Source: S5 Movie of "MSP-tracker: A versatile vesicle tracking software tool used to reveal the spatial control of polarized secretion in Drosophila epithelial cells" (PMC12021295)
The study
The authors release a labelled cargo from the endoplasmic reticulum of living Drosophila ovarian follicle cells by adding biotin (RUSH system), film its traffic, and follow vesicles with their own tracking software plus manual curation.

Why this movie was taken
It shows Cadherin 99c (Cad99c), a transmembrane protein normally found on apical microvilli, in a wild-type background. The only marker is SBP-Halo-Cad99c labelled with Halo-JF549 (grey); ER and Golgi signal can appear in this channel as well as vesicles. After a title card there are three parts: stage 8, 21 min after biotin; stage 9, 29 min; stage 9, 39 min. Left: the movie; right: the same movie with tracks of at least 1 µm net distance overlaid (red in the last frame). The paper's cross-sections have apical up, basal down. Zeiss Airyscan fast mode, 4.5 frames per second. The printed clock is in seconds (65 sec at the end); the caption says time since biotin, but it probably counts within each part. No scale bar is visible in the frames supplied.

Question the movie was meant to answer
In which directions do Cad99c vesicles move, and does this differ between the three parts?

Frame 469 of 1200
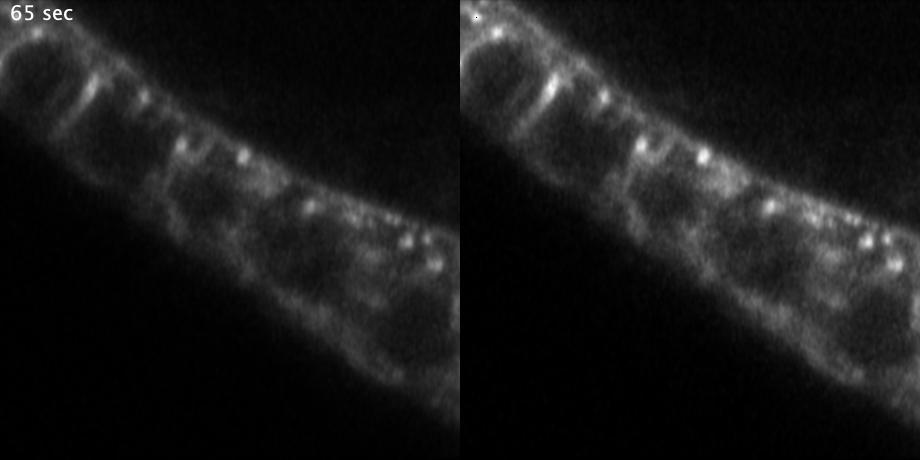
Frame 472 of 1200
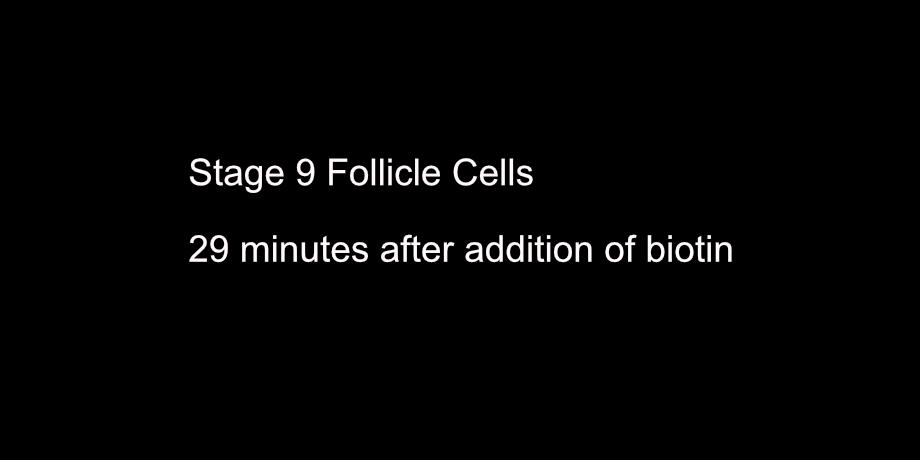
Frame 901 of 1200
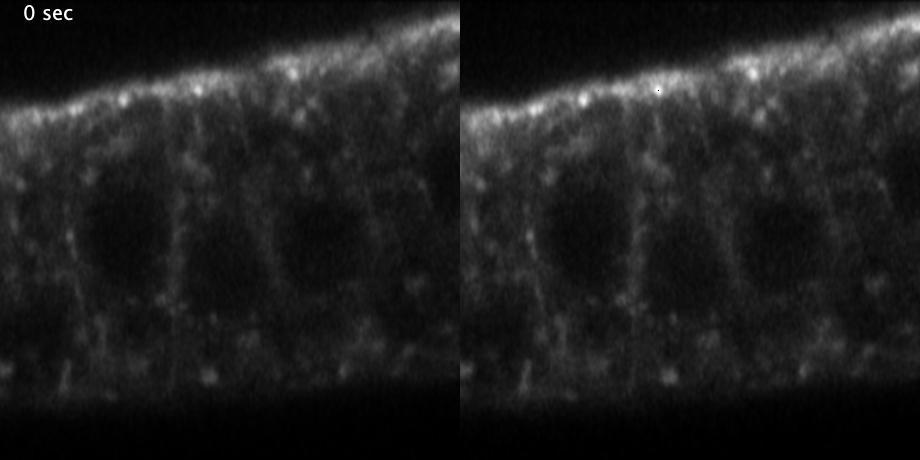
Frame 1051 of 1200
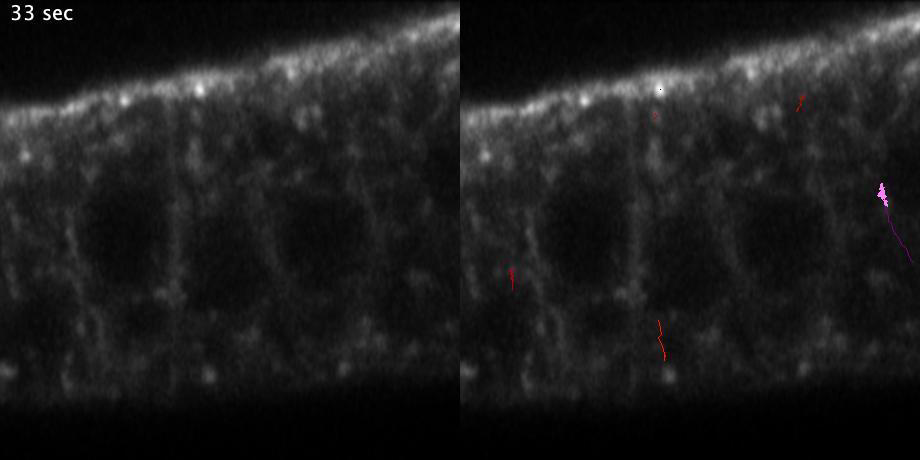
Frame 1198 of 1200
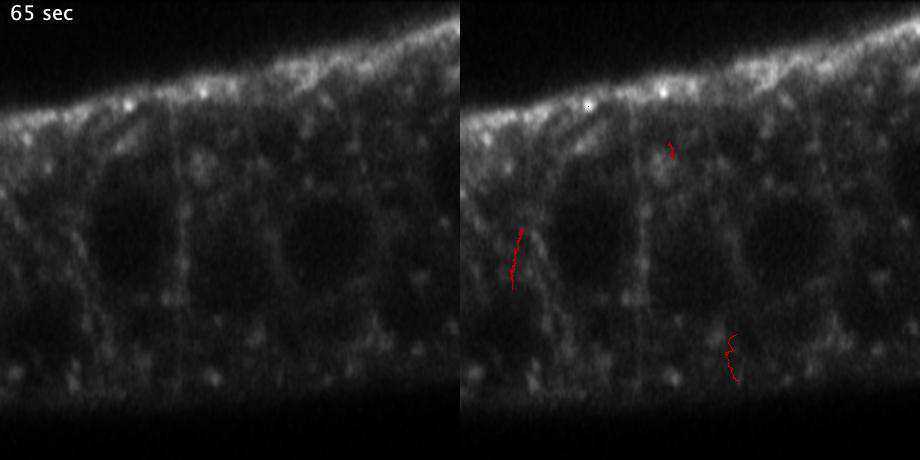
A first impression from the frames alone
A fast apical carrier reaches a long-jittering spot just before that spot's track ends. Seen: one tracked spot stays confined from about 5 to 33 s. At 33 s a new, long, straight track from the basal side points to its position and nearly touches it. By 35 s the jittering spot's track is no longer displayed, after about 28 s of persistence. Inference: the mobile carrier may have fused with, picked up or displaced the stationary compartment. It may also have used a microtubule that passes the compartment, or the tracker may have swapped identities. The confined spot only spread basally near the end, which would fit a swap as it passed the 1 µm threshold. The notes follow the fast run to 38 s, but the dark overlay is not discernible in the 35 s sheet, so the outcome needs checking.

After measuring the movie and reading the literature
A fast vesicle runs past a slow spot
In one event in a fly egg-chamber cell, a fast cargo vesicle reaches a slow bright spot and a vesicle leaves at once on the far side while the spot stays visible, so the slow spot's "ending" is only its drawn track being dropped.

Limits first. This is one encounter. My brightness test for fusion is weak, depth and content exchange are untested, and no second clear Cad99c case was found.

The first reader saw a fast Cad99c track reach a long-jittering spot whose track then disappeared. The display is as described: the slow track is drawn until frame 1051 and absent at 1053. The fast track is hidden at the same moment and returns at 1063-1065 beyond the spot.

The unmarked left half shows what happened to the objects. The slow spot does not vanish; it is visible on every inspected frame after contact to 1083 and as a band to about 1145. A faint streak enters from the basal side at about 1.1 um/s and another leaves apically at about 0.56 um/s. Scored together with matching timing they reach 18.8, against 11.3 for the best pair elsewhere on that path and at most 10.7 for nine control paths. There is no positive dwell, and the moving spot is unresolved for about 1.3 s. The two fitted lines do not join exactly, because the speed changes at or near the crossing.

The slow spot's brightness changed by -116. Nearby null times give an SD of 101, a wider set 226; a fused vesicle of 300 units would be detected in about 81% of cases. Brightness thus leans against fusion without excluding it; the departing streak is the stronger evidence. The fast signal is 333 +/- 92 before and 233 +/- 68 after, so partial transfer remains possible. The slow spot was already drifting basally, so displacement is not supported.

The best reading is a pass-by, about 0.75, with the slow track probably cut because the spots overlapped. Same-vesicle identity and the cause of the cut are inferences; tracks were also manually curated. Touch-and-go contact keeps about 0.12.

In the Nidogen movie S6, one clear and one possible crossing of persisting bands occur among 12 kymographs. S8 gave 0 of 6 but several were unreadable. Whether tracks are dropped at such crossings could not be tested.

Fig 5C already plots the fast run as one apical arrow, and a short basal arrow matches the slow spot. That drifting spot therefore appears to count as one basal vesicle track, a minor caveat in line with the paper's own remark that mini-Golgi resemble vesicles. Carriers getting past other vesicles are described in PMC5482975. What remains new is one example in another cell type.

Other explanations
Complete fusion or pick-up, with nothing leaving: about 0.03. Contradicted mainly by the exit streak; intensity alone does not exclude it.
Brief kiss-and-run, partial transfer, or fusion followed by immediate budding of a similar carrier: about 0.12. Not excluded in one colour; must fit in about 1.3 s.
Displacement of the slow spot: about 0.01. Its drift began before contact and its position does not jump.
False link to a pre-existing apical spot: about 0.03. The raw exit streak is seen at 1055-1063 before that spot is reached.
Lasting identity swap: the fast track resumes on the moving object, so not supported; a shared detection near 1051 is possible.
Remaining about 0.06: two unrelated carriers by coincidence, or other causes.
Microtubule switch or steric slowing is compatible with the pass-by and was not imaged.

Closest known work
Nearest: PMC5482975 (opened, passages): vesicles moving along microtubules past other vesicles (six cases mentioned) and past intersections, with pausing or off-axis motion. Same: a carrier gets past another vesicle. Differs: endolysosomes or microspheres with 3D tracking in cultured cells. Left as new: only one Cad99c example in a fly follicle cell.
PMC9359993 (opened, passages): kiss-and-run on sorting endosomes, residence in about 4 s (HeLa) or 7 s (worm) steps; here 1.3 s or less and exchange untested.
PMC4958304 (opened, passages): Cad99C moves apically in Rab11 endosomes with dynein; same cargo and cell type, no such encounter in passages read.
PMC12021295 (source, opened): plots both tracks.
PMC12937800, PMC10662051: search summaries only, not opened.

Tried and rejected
Withdrawn from my first version: that fusion would exceed the null by about 3 SD (the wider null has SD 226), and that at least two S6 kymographs show crossings (only one clear, one possible). Automated scan for tracks ending beside other tracks: failed on compressed overlay colours. Reading the outcome from the overlay alone: rejected, since both tracks are hidden at contact. Speed change as an effect of contact: not claimed, n=1. S8 absence is not used as evidence, because several kymographs were too dim.

